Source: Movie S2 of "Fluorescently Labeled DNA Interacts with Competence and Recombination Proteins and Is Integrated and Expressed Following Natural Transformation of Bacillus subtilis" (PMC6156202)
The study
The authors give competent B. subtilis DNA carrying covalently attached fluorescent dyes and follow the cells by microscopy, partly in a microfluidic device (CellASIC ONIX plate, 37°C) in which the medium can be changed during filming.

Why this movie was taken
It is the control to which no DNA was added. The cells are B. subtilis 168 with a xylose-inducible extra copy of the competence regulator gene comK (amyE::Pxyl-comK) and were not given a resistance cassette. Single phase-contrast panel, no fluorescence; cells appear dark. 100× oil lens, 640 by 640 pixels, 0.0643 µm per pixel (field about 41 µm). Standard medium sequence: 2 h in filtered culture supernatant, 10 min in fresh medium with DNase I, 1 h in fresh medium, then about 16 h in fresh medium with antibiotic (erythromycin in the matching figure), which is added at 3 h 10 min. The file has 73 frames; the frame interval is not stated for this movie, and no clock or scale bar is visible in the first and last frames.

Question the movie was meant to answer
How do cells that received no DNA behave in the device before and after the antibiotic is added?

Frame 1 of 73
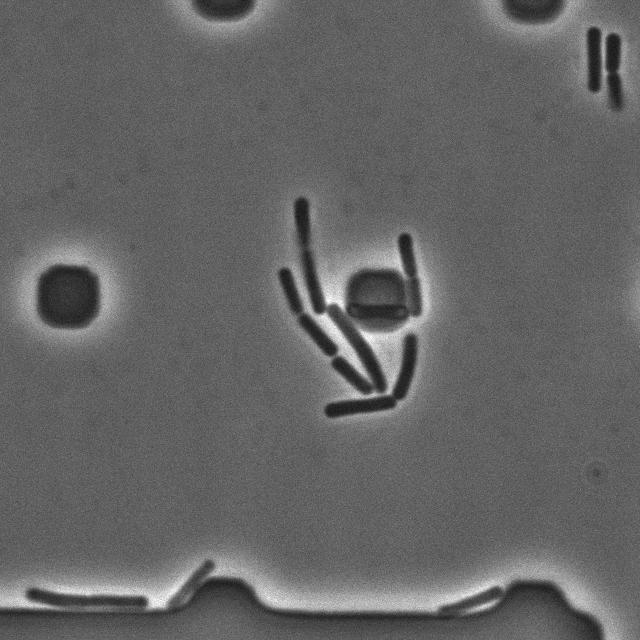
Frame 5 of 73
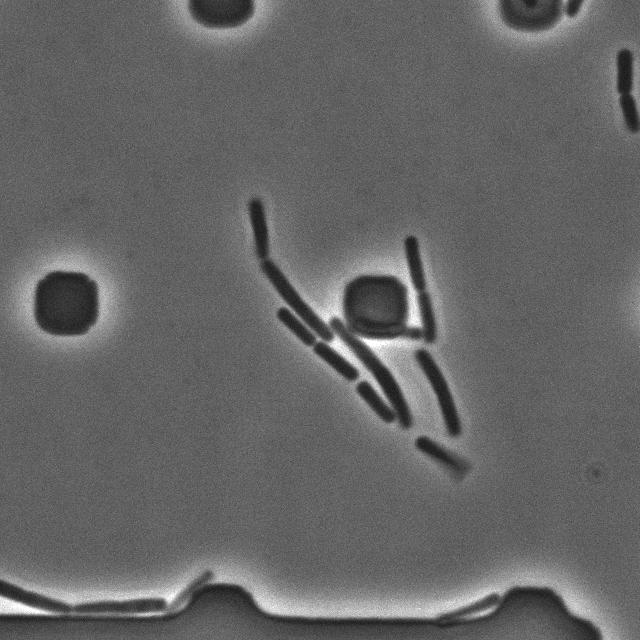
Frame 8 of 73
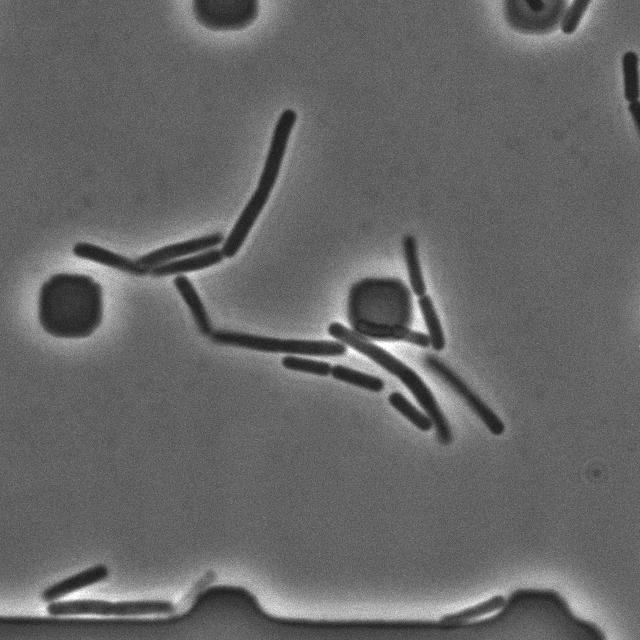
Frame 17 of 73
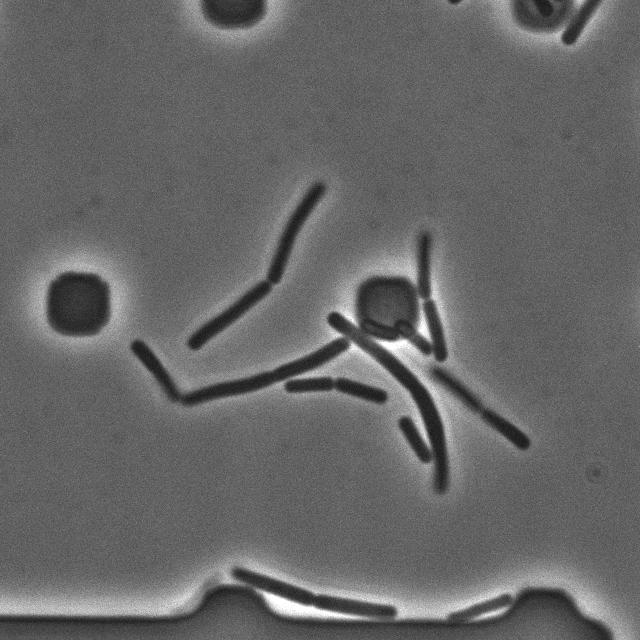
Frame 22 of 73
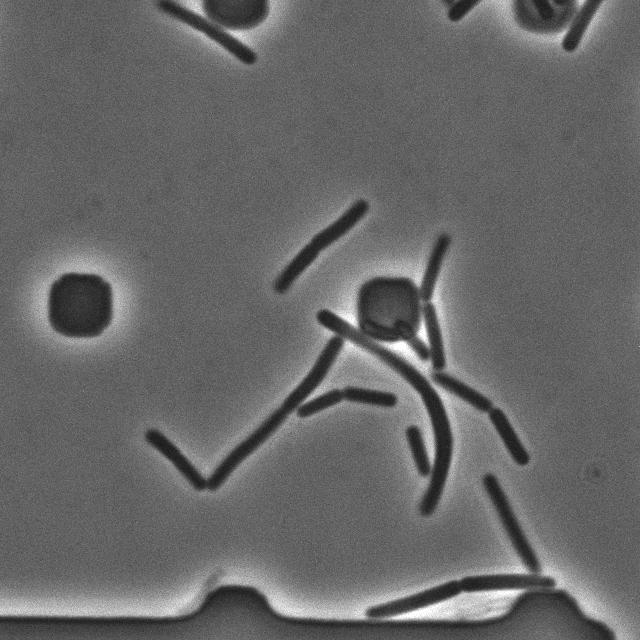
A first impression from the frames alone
Growth drops sharply at one step, before the antibiotic is due. Seen: the curved rod falls from about 9% to about 4% per frame just after frame 8, then to about 2%, and the neighbouring long cell slows at the same step. If frames are 15 min apart this is the switch from culture supernatant to fresh medium, about an hour before the drug. Fresh medium would ordinarily be expected to speed growth. Inference: the forced comK programme, xylose or another component differing between media, DNase medium, a temperature or flow shock, or an uneven frame interval. The control's slow state therefore cannot be assigned to erythromycin alone.

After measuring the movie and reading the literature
Early slowing in control, cause and clock unknown
In the no-DNA control film all four growing cells or cell pairs I could follow slowed three- to six-fold early on, but this film carries no clock and cells in its sister films showed no such fall when fresh medium should arrive, so an earlier-than-assumed drug effect is the likeliest, though untested, cause.

What cannot be tested comes first. The control film has no clock, no mark of medium change and no replicate, so the cause of what follows is inferred.

What is seen: 4 of 4 growing cells or cell pairs followed over frames 1-18 slow down. The curved rod falls from 8.3 to 2.8% per frame, the left-chain long cell from 12.1 to 2.8, the right-hand rod from 7.7 to 1.9, and a pair beside the pillar from 7.0 to 1.1. A fifth, small cell barely grows at any time, which puts length noise near 1%. The slowing is not one shared step: the breaks are at frames 8.25, 7.5, 6.25 and 5.5, and the early two do not overlap the late two.

The first reader linked this to the switch from supernatant to fresh medium. At 15 min per frame that switch is at frame 9, after all 4 breaks, and the drug would be due at 13.7, where 2 of 3 units show no further fall and one, the dividing right-hand rod, does. In the sister films, all with DNA, 0 of 3 fall near the switch. In S5 total cell area grows faster at frames 8-11; one S5 cell goes from 11.6 to 18.8% per frame and one S1 cell from 3.1 to 7.3. These checks are modest: with 3-pixel tip error only the S1 cell's rise is secure, a second S1 unit is ambiguous, and S5's central cluster hardly changes. In S3 growth is fastest at frames 3-5 and nearly stops at 6-8, but its frame times are unstated.

My best guess, at 55%, is the drug acting earlier on this film's frame count than assumed. If filming began near the fresh-medium switch, the drug would be due about frame 5.7. This explains the single main transition. It does not explain why cells differ by 2-3 frames, and the early growth rate does not tell which medium the film starts in, because S5's supernatant rates overlap it. A few DNA specks in S1 (2, 5 and 2 in frames 10-12) and its late speeding-up suggest that film and pump clocks can differ, weakly.

Nutrient exhaustion or disturbed flow (20%) is the main rival, since cells swing and arrive at frames 5-8. The competence programme is also possible.

The paper reports slow control growth after antibiotic, but no pre-drug rate or onset, and Figs 5 and S3 do not supply one. What is left is a caution, limited to this one field: frame number in S2 should not be read as time since the first medium.

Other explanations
(a) Supernatant-to-fresh switch (xylose loss, DNase, new medium): about 13%. For: no S2 clock, and no other no-DNA film. Against: at 15 min/frame 4 of 4 breaks precede frame 9; 0 of 3 sister films show a fall there; drug at 13.7 would then have no common effect.
(b) Nutrient exhaustion or flow/loading disturbance before the switch: about 20%. For: staggered onset; cells swing and arrive at frames 5-8; all 4 breaks come before 2 h if the nominal clock holds. Against: no recovery later in S2, though 'fresh medium' should follow on that clock.
(c) Forced comK programme stopping elongation: about 8%. For: competence-linked elongation block is known; N never grows. Against: comK overexpression elongated cells; four previously growing units slow within 3 frames.
(d) Changed frame interval: about 3%. It would rescale every cell at one frame; the breaks differ.
(e) Measurement error as the whole cause: about 1%.

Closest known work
PMC6156202 (opened; source, nearest): same movie; states slow control growth after drug; does not time the onset. What is left as new is only the per-cell timing, 4 units in one field.
PMC4474612 (opened, passages): on dilution into fresh medium non-competent cells resume growth while competent cells stay elongation-blocked for over 90 min. Same: growing and non-growing cells side by side; differs: growing cells do not slow.
PMC12403567 (opened, passages): comK overexpression blocks replication and division and elongates cells; differs: no slowing on medium change.
PMC4896167, PMC5118428 (search abstracts only, not opened): K-state linked to growth arrest; PMC5118428 also to antibiotic tolerance.

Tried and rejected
Threshold segmentation and skeletons: touching cells merge; replaced by traced tips. A check returned nothing; redone in checks. S2 background as a marker of medium change: no lasting step. S1 green dark area: unusable; blue-channel area is noisy, and its right cluster shows no clear rise. S1 specks at 4 sigma do not exceed the inverted control, so I dropped the earlier claim that specks at frames 9-12 date washout; only the few at 7 sigma remain. S5 blue specks fall at frames 8-10 but reappear at 12-16, so they are not a reliable clock. I also dropped the claim that S2's early rates identify fresh medium, since S5's supernatant rates overlap them. S5 area after frame 12 suffers from crowding and focus. S3 frame times are unstated. Searches found no direct single-cell record of erythromycin onset in B. subtilis.

